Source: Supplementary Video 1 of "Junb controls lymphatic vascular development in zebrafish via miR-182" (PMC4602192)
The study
The authors inject one- or two-cell zebrafish embryos with morpholinos (antisense oligonucleotides that block a chosen transcript), or with CRISPR guide RNAs plus Cas9 mRNA, and examine how the transcription factor genes junba and junbb and the microRNA miR-182 bear on vessel development.

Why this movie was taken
It belongs to a set of four videos of the heart region at 48 hours post fertilisation (hpf), one per injection group: standard control morpholino, junba morpholino, junbb morpholino, or both. This one is a living embryo injected with the standard control morpholino (std-MO), so no junb gene is targeted. The related vessel experiments use the Tg(fli1:EGFP)y1 reporter line, but this movie appears to be plain transmitted light, with no fluorescent marker visible. Single panel, head to the left, 320 by 240 pixels, 288 frames, of which about 180 are distinct (the rest are repeats). No clock or scale bar is visible in the frames supplied; frame interval and scale are not given.

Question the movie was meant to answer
In a control-injected embryo at 48 hpf, what do the heart and its beating look like, as a reference for the other injection groups?

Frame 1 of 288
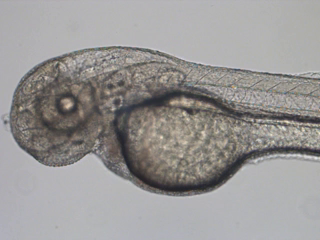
The heart of this two-day-old embryo lies in the pericardial cavity, wedged between the underside of the head and the front of the yolk. At this stage in zebrafish, it is a looping tube with two chambers. Pacemaker cells at the venous inlet start each beat, calcium-driven contraction spreads through the atrium, is delayed at the atrioventricular canal (present by 48 hpf, PMC8371477), then crosses the ventricle. Blood collected by veins over the yolk enters the atrium and leaves through the outflow tract to the aortic arches. The control morpholino targets no junb gene, so this embryo sets the baseline for heart form, beating and pericardial fluid, and controls for injection itself.

The embryo looks healthy: the yolk and its extension are intact, the trunk is straight with regular somite boundaries, and the brain is clear. The pericardium is a slim wedge hugging the yolk rather than a swollen sac, which argues against oedema and the fluid backup expected of a failing heart. A reddish-brown patch inside it, against the yolk, is probably haemoglobin in red cells. It runs from just under the head to the ventral end of the cavity, so it could fill one chamber or both; a single frame does not separate them. The weak eye pigment probably reflects pigment suppression, as is common for imaging. One frame cannot show beating.

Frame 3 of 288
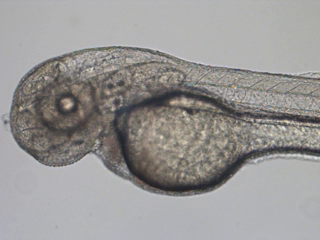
The heart is probably near the end of filling its ventricle. The haemoglobin-coloured patch becomes a little denser by this frame, mainly in its part nearest the head, and the heart's anterior edge is pushed out toward the head, while its ventral end is drawn back from the pericardial wall. The eye, somites and pericardial outline hold still, so the change belongs to the heart rather than a body twitch. The part nearest the head is probably the ventricle, since the outflow tract leaves on that side, and the ventral part the atrium, since blood from the yolk arrives there. The whole heart turning through focus could look similar over so few frames.

The circulation gives a second clue. In the dorsal aorta under the trunk muscle, red cells slow until single flecks stay almost in place from frame to frame, as expected late in diastole, when the ventricle is not ejecting. Red cells also move over the front of the yolk, in the common cardinal vein, the broad channel that at this age returns blood to the atrium. A full cycle is not yet visible, so rate and rhythm cannot be judged.

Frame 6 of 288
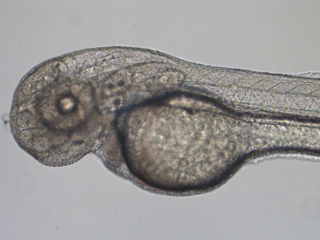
The heart contracts: the chamber nearest the head, probably the ventricle, shrinks away from the head within a frame or two, while the ventral chamber against the yolk, probably the atrium, swells toward the pericardial wall. Haemoglobin colour falls in the part under the head and rises in the ventral part, so it shifts rather than simply fading. The head, somites and yolk margin hold still.

This is what a ventricle ejecting while the atrium refills from the veins would produce. Colour passing from the atrium into the ventricle would run the other way if these chamber assignments are right. Red cells in the trunk aorta are still nearly stationary at the end of the interval, so if ejection has begun its pulse has not yet reached the trunk. The heart rocking as one body could shift both edges together, and the valve cannot be traced, so the assignments stay provisional. This is still less than a full beat, so rate and rhythm remain open. The pericardium stays slim, with no sign of fluid building up.

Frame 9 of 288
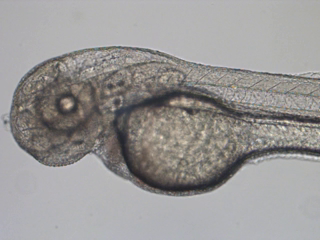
The ejected pulse reaches the trunk: red cells in the dorsal aorta, almost still until frame 7, suddenly move too fast to be followed and blur along the vessel by frame 8. This is the strongest sign yet that the heart is pumping, because rocking or refocusing of the heart could not accelerate cells in a distant artery. It follows the shrinking of the chamber under the head by about three frames, which fits that chamber being the ventricle and the pulse needing time to travel.

The heart itself has already turned around. The chamber under the head begins to expand and regains haemoglobin colour, while the ventral chamber starts to draw back from the pericardial wall. The atrium is probably starting to empty into a relaxing ventricle. Red cells continue to cross the front of the yolk in the common cardinal vein, so venous return does not stop. The pericardium remains slim, with no visible pooling of fluid. One cycle is not yet complete, so rate remains unread.

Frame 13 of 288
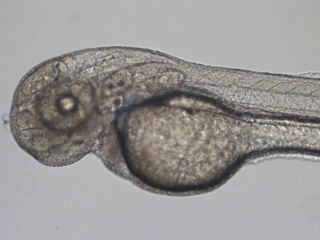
The heart completes its first visible cycle, refilling the chamber nearest the head, probably the ventricle. That chamber expands toward the head and keeps its regained haemoglobin colour, while the ventral chamber, probably the atrium, draws back from the pericardial wall. The two therefore move in opposite directions, as expected when atrial contraction loads the relaxing ventricle. By frame 13 both edges are close to where they stood in the first frames, about 12 frames earlier. The eye, somites and yolk margin hold still.

The aorta follows the same cycle. Red cells that were blurred by speed become distinct again as they slow, drifting toward the tail before they almost stop. Below the aorta, cells in the cardinal vein move toward the head with far less pulsation, returning blood to the heart. This movement in two vessels, with opposite directions, shows that the beats drive a working circulation. Many frames are repeats and their interval is unknown, so the cycle length cannot yet be turned into beats per minute.

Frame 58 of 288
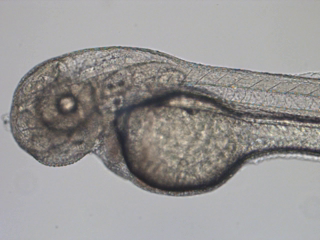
The heart is still working in the same state as at the start, about four beats later, and its rhythm is now plain. The chamber under the head, probably the ventricle, shrinks and the ventral chamber, probably the atrium, swells at intervals of about 12 frames, while the eye, yolk margin and somites stay put. Each contraction is followed by one surge of red cells in the trunk aorta. In the latest cycle the presumed ventricle is full at frames 50 and 51, contracts by frames 53 and 54, and the aorta runs fast from frame 55 while both chambers return. This repetition and the paired surges make beating certain. Pacemaker cells that depolarise spontaneously would set such a rhythm, with each chamber relaxing and refilling as calcium is cleared from its muscle.

The colour beside the yolk is a weaker guide, because blood moves between two adjoining chambers and total colour hardly changes. The pericardial outline is unchanged and slim, and blood still lines the ventral yolk rim without obvious pooling. Pumping is therefore probably keeping pace with venous return, the expected control condition. Absolute rate remains open because the frame interval is not given.

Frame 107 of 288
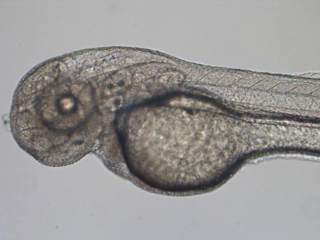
The heart is still beating steadily about four beats later, with no visible change in its condition, so the control state is holding. In the latest cycle the presumed ventricle, under the head, is full around frames 96 to 98, contracts and loses colour over frames 99 to 101 as the ventral chamber swells, and is refilling by frame 107. The aortic surge comes after the contraction, around frames 102 to 106. The cycle again takes about 12 frames, which fits a stable pacemaker rhythm.

The pericardial cavity keeps its slim wedge shape, and the blood along the ventral yolk rim has not visibly pooled. Zebrafish embryos at this age get enough oxygen by diffusion, and in other work mutants without a heartbeat survive for days, often with pericardial oedema. A healthy body alone would therefore not prove good pumping. Here the evidence is more direct, because each contraction drives red cells down the trunk aorta and the cardinal vein brings them back. The valve itself is not resolved, so backflow across the atrioventricular canal cannot be judged.

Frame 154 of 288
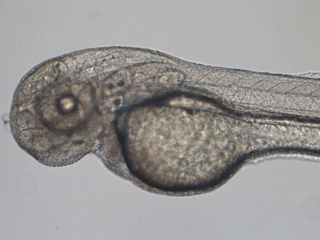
The heart keeps its steady control state, with no visible change in form, filling or surrounding fluid several beats later. In the latest cycle the chamber under the head, probably the ventricle, is full at about frame 144, shrinks and pales by frame 148 while the ventral chamber swells, and has regained its size and colour by frame 154. Red cells in the trunk aorta speed up from frame 149 and are slowing again at the end. Blood is therefore entering and leaving without progressive congestion.

The small change in total colour need not mean weak contraction. Blood gained by one chamber is roughly matched by blood lost from the other, and in this side view the two lie in one continuous patch. In zebrafish, looping also places the ventricle to the right of the atrium by about this age, so the chambers probably overlap partly along the line of sight, which would mute the change further. Stroke volume therefore cannot be read from the colour, although the alternation of the chambers can.

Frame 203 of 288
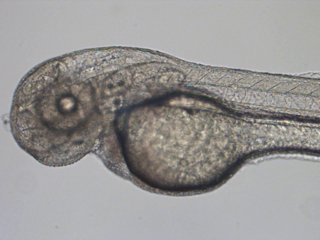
The heart is still in its steady control state, with no lasting change in blood content, position or surrounding fluid. In the latest cycle the presumed ventricle is full at about frame 193, contracts by frame 196 as colour shifts to the ventral chamber, and is refilled by frame 203. The aortic surge follows over frames 198 to 201. Filling and ejection are therefore continuing without progressive congestion, as the slim pericardium and the unpooled blood along the ventral yolk rim also suggest.

The head and trunk remain still, although two-day-old zebrafish can already twitch or swim when touched, so the embryo may be anaesthetised. The heart can keep beating because its rhythm arises in its own pacemaker muscle cells, and cardiac innervation is not needed at this age. In other work, tricaine at ordinary anaesthetic doses cut ventricular wall motion in two-day embryos by about 30% before it significantly slowed the heart (PMC2291041). Beating could therefore be compared fairly between injection groups only if they were handled alike, and a normal rate would not exclude a drug effect on contraction. Absolute rate remains unresolved.

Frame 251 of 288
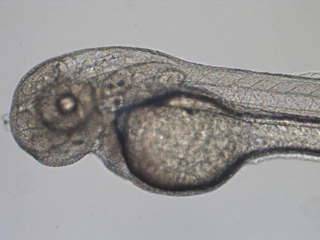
The heart remains in its steady control state near the end of the movie, with no lasting change in form, blood content or pericardial fluid. In the latest cycle the presumed ventricle is full at about frame 240, contracts by frame 244 while the ventral chamber swells, and is full again by frame 251. Its span of about 12 frames is the same as before, so pacemaking is still regular. Over the front of the yolk, red cells keep moving ventrally in the common cardinal vein at a fairly even pace, and those along the ventral yolk rim creep forward toward the heart. Venous return is thus much less pulsatile than the aorta, where cells surge and nearly stop with each beat.

This steadiness matters for a vessel study because blood flow itself shapes vessels. In other zebrafish work, loss of flow alters the remodelling of some vessels, so vessel defects in a junb-depleted embryo with a failing heart could be secondary. This control shows no congestion or swelling, and the front of the trunk is perfused, with tailward flow in the dorsal aorta and headward flow in the cardinal vein. Absolute rate is not resolved here.

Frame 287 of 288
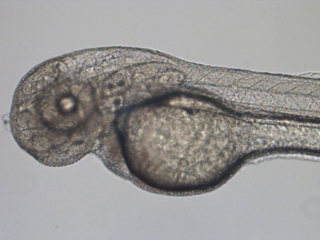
The heart ends the movie in the same working state in which it began, still cycling with no sign of slowing or arrest. In the last cycle the presumed ventricle, under the head, is full at about frame 277, contracts and pales by frames 279 to 281 as the ventral chamber swells, and is full again at the end, with the aortic surge falling between. The eye, somites and yolk margin hold still, and the size of the edge movements is the same as in the first beats.

The unchanged, slim pericardium probably reports on a longer period than the beats do. Oedema generally builds over hours as fluid balance fails, so its absence suggests adequate heart function well before filming, whereas the movie samples only a run of about 24 beats.

As a reference, this embryo therefore shows regular beating, two regions of the heart that fill and empty alternately, one aortic pulse for each beat, steady venous return, and no pericardial swelling or visible venous pooling. It cannot supply stroke volume or a precise atrioventricular delay, its heart rate needs a frame interval that is not given, and one animal does not show how much control embryos vary.

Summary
The zebrafish heart at two days is a looping two-chambered pump in which muscle pacemaker cells at the venous inlet trigger atrial, then ventricular contraction. In this embryo it beats throughout, from frame 1 to 287, with 24 cycles of about 12 frames each and no pause, missed beat, slowing or loss of amplitude. Two parts of the heart move in opposition. The part under the head, probably the ventricle, shrinks and pales as the ventral part against the yolk, probably the atrium, swells and gains haemoglobin colour, and then the reverse. The outer pericardial margin stays fixed, which rules out body movement or stage drift.

The movie also shows the circulation this drives. Red cells in the dorsal aorta surge tailward once per beat, about three frames after the presumed ventricle contracts, then slow until they almost stop. The surge arrives slightly later farther along the trunk, as a travelling pulse should. Cells in the cardinal vein move headward, and those in the common cardinal vein cross the front of the yolk ventrally at a fairly even pace, then creep forward along the ventral rim to the heart. The pericardium remains a slim wedge and blood does not visibly pool, so pumping is probably keeping up with venous return.

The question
The movie answers the question well for rhythm and circulation, less well for heart form. The control heart sits in a slim, unswollen pericardial cavity, contains blood, beats regularly, and ejects into the aorta on every beat. The frames give no interval, but the clock in the study's control trunk movie advances one second for about every 25 frames, and that movie has the same proportion of repeated frames. If this movie was made the same way and both play in real time, the rate is about 125 beats per minute, close to the 141 ± 14 reported for two-day embryos at 22 °C (PMC2291041). Looping, the valve, stroke volume and the exact atrioventricular delay are not resolved. It is therefore a useful reference for swelling, perfusion, rhythm and arrest, but a weak one for subtle contractile defects, and it shows only one animal.

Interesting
1. The two heart regions alternate while the outer pericardial margin hardly moves. One chamber probably fills as the other empties, keeping total heart volume nearly constant. I am confident of the opposed motion and of ejection, because the aorta surges each time, but less so of the chamber names, which rest on where venous blood arrives and on the order of contraction and surge. Some of the motion may be the whole heart rocking. High-speed imaging of a cardiac muscle reporter such as myl7:GFP would settle it.

2. Each cycle is asymmetric: the edge under the head withdraws in roughly a quarter of the beat and returns over more than half of it. The pattern survives averaging over all beats, so repeated frames do not create it, although they do make single cycles look stepped. It probably reflects fast ventricular contraction and slower refilling. Because edge brightness is only an indirect measure of wall position, filming above 100 frames per second with calcium imaging would test it.

3. The aorta nearly stops between beats while the common cardinal vein flows fairly evenly. I am confident of the contrast. The vessels and capillaries between them probably damp the pulse. The embryo also stays still, suggesting anaesthesia or rest. Tricaine can weaken contraction before it slows the heart (PMC2291041), so comparing aortic flow with and without drug would show whether this reference is affected.

